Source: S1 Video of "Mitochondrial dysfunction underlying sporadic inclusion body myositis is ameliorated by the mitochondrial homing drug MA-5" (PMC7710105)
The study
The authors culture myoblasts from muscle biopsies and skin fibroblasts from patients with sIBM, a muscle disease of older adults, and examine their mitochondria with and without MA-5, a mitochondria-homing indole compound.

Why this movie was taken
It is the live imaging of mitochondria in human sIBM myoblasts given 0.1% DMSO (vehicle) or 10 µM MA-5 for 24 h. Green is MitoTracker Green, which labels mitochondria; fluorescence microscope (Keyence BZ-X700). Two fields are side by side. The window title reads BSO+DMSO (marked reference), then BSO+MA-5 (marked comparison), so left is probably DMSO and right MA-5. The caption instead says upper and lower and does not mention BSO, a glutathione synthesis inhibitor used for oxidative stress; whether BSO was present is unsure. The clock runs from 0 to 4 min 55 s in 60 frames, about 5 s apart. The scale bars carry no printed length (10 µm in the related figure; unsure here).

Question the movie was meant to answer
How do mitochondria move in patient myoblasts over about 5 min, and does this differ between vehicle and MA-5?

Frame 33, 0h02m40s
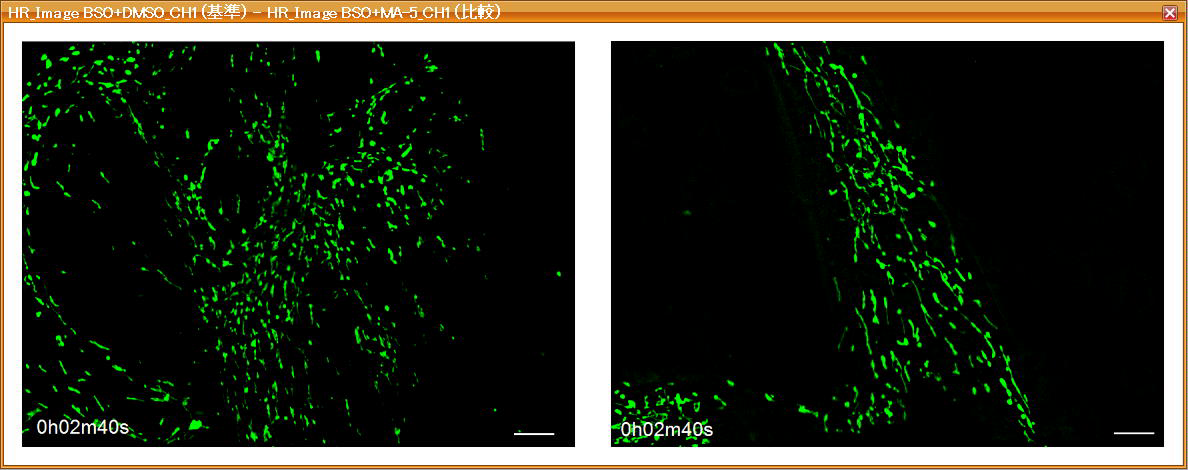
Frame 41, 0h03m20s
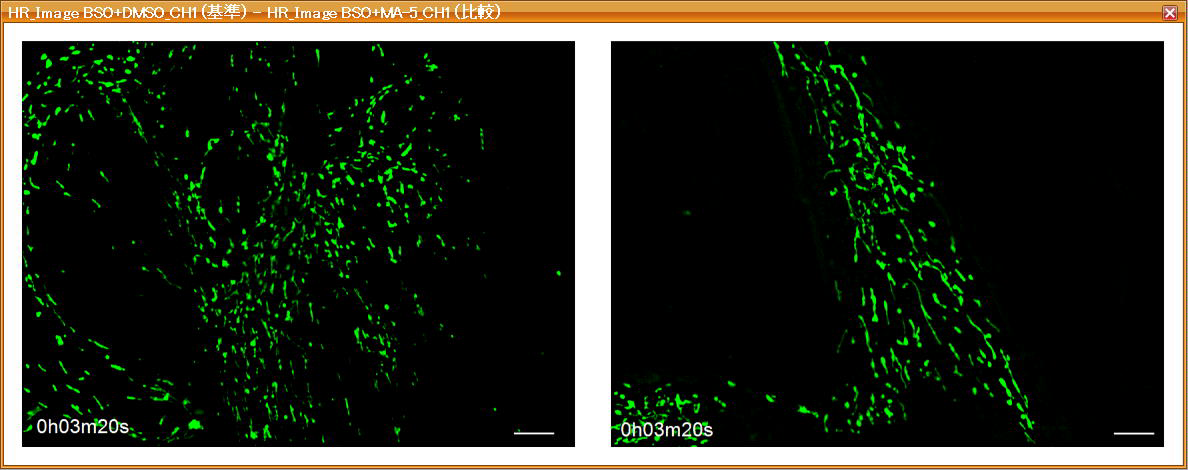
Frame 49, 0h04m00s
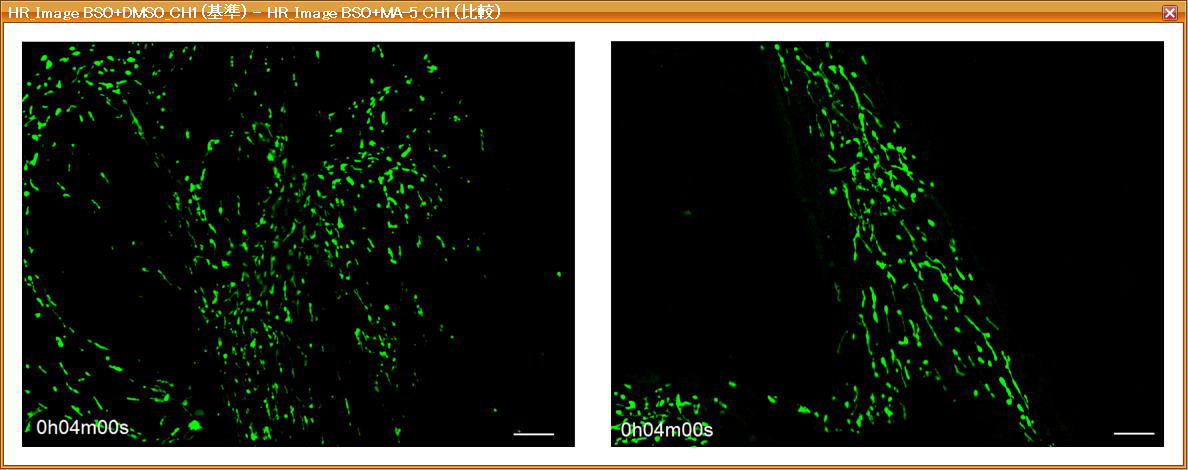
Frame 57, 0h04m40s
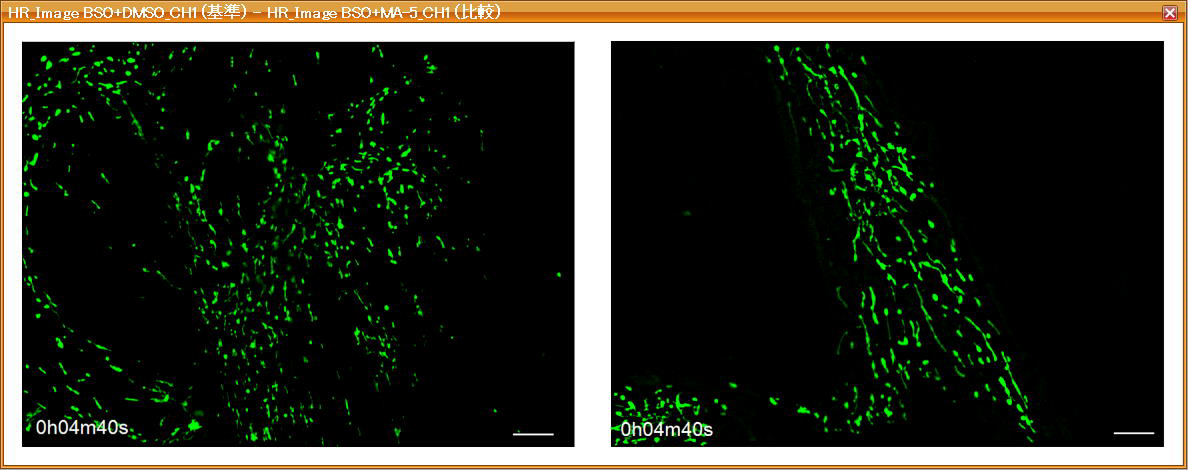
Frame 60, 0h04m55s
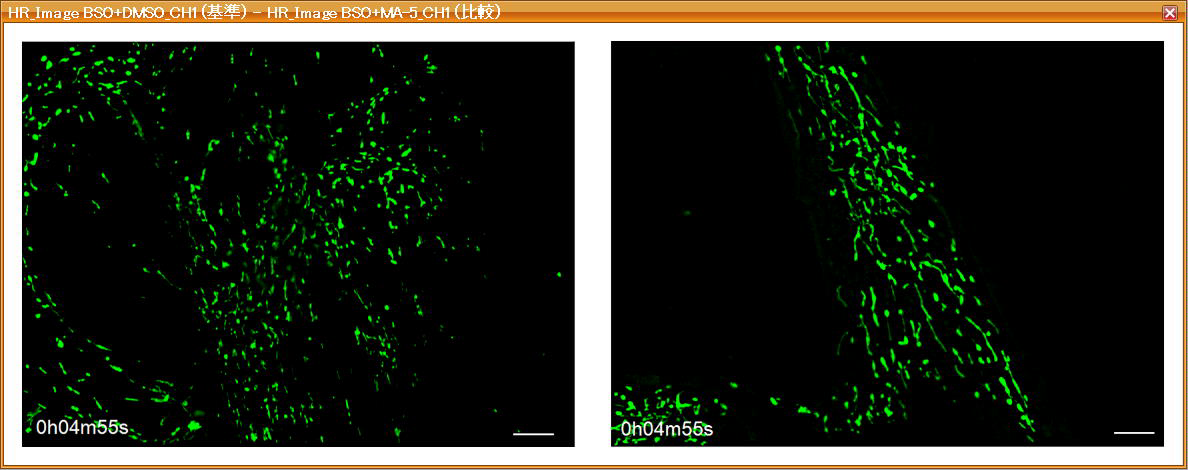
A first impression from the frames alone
A thin tubule is drawn from a mitochondrial bundle, breaks away and keeps travelling at about half speed. Seen: one strand lengthens along the cell edge from 4 min, its tip advancing near 0.3 µm/s (if the bar is 10 µm). It separates at 4 min 25 s and slides on near 0.15 µm/s. Known: kinesin-1 can draw out mitochondrial tubules, and pulling can trigger division of a thin tail. Inference: continued travel favours a motor still attached over elastic recoil. The slowing is odd, because losing the tether should lower the load. The motor may have been near its unloaded speed already, opposing motors may have engaged, or the longer freed body may drag on other structures. The strand may also have been a separate mitochondrion lying beside the bundle.

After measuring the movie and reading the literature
Thin mitochondrion slides free, then stops and starts
In one event in one patient muscle cell, a thin mitochondrial thread emerges along the cell edge and becomes visibly separate from a bright bundle; it moves in stops and starts instead of at a steady half speed, and the movie cannot show that it was ever attached.

The tests that would settle this cannot be run: a label proving continuity, faster unprocessed images, and motor or DRP1 inhibition. One further test came out mostly against the reader: the slowing appears at 1 of 4 detection thresholds.

This is one event in one cell. At the upper left edge of the probable MA-5 cell a thin thread shows faintly from about frames 45-47, draws back, advances from frame 49, and has a clean gap from the bundle by frame 55. Drift is under one pixel and no frames repeat. So the thread, its advance and its final freedom are seen.

If the bar is 10 µm, the tip moves at 0.33 µm/s in frames 49-54 and averages 0.12-0.15 µm/s after, at the most sensitive threshold only. The freed thread does not glide at half speed. It steps back about 1.4 µm, its rear then runs at about 0.35 µm/s for 15 s, and it stalls. Tip against tip gives p = 0.02; tip before against rear after gives 0.13. One mitochondrion already free on the same edge varies from 0.10 to 0.46 µm/s between frames. The puzzle of a motor slowing when its load falls is not established.

Was the thread drawn from the bundle? The junction signal is above noise in 5 of 6 frames before release, which favours a connection, and at noise in frame 51, which does not. In frames 53-54 a small separate fragment lies in the junction. The bundle-end bead moves back about 2.6 µm as the thread advances, and the freed thread shortens by 10-20%, as a tubule under tension might. A rod of fixed length sliding from under the bundle predicts the rear in frames 53-54 about equally well, yet matching the strand's profile supports sliding in only 2 of 5 frame pairs. I hold the two readings even. Motors, microtubules and fission are untested.

No repeat was noticed in the DMSO field or the fibroblast movie, but by eye and without a positive control.

The source paper reports only average motility; Figs 3 and 6 show stills of these fields and bar charts, and the S1 File has no tracks. The nearest known work is tail-autotomy fission; dynamic tubules are reported in skeletal muscle cells, and similar speeds with pausing and reversing in fly axons. What is left is at most one unresolved example in a patient's myoblast.

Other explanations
Tubule pulled out, then fission (tail autotomy), about 45%. For: junction signal in 5 of 6 frames; the tip probes out and back at frames 46-48; the bundle-end bead moves back about 10 px (2.6 µm) in frames 49-54, like recoil; the freed strand shortens 10-20%. Against: noise-level junction at frame 51; bead retreat starts before the clean gap; blur and a passing fragment could give the junction signal.

Elastic recoil alone moves the strand after release, below 5%. Against: the first move is backward, and the rear then covers about 5 µm in 15 s.

Real slowing caused by loss of the tether, about 5%. For: p = 0.02 at one threshold. Against: 3 of 4 thresholds, p = 0.13 with the rear, the rear burst (0.35 µm/s) equals the earlier tip speed (0.33), and a free mitochondrion varies from 0.10 to 0.46 µm/s.

Artefact of focus, haze-reduction-type processing (inferred from 'HR_Image' in the title) or compression, about 10% for gap timing and tip position. For: dark halos, block edges, tip near noise. Against: the freed strand and its rear end are clear in six frames (55-60).

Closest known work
Nearest, PMC10998583 (opened): spontaneous tail-autotomy fission; a thin tubule extends from the body and disconnects (19.5% of tubules; lost with nocodazole; driven by pulling). Same: thin strand, advance, gap. Differs: COS-7 and other lines, outer-membrane label, connection seen; no before-and-after speed in the passages read. Left as new: at most one possible example in an sIBM myoblast, with a backward step and stop-and-go travel afterwards, origin unresolved.
PMC7478960 (opened): KIF5B-driven mitochondrial dynamic tubulation; says dynamic tubules are seen in skeletal muscle cells. Differs: nucleoid transport, not release.
PMC4705540 (opened): fly axon mitochondria at 0.23-0.28 µm/s, with pausing and reversing ones and fusion and fission with stationary ones. Similar speeds, other cell.
PMC10011603 (abstract only): TRAK adaptors recruit kinesin-1 and dynein; background for reversals.

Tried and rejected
Drift as the cause: rejected, 0.8 px or less against steps up to 9 px. Repeated frames: none. Plain ±4 px maximum kymograph: ambiguous near the bundle, so a ridge score with a noise floor was used; the plain one does show a bright mitochondrion moving the opposite way along the edge in frames 4-13, a positive control for the path. Profile matching to separate stretching from sliding: undecided, 2 of 5 pairs for sliding. Rigid-rod prediction: agrees at 2 of 2 visible frames, but confused by the fragment. Automatic track of the fragment failed at frame 58, where it jumped to a neighbour; its apparent reversal at frames 58-60 is by eye only and its identity there is uncertain. Continuity through the bundle: not testable, the bundle is clipped.

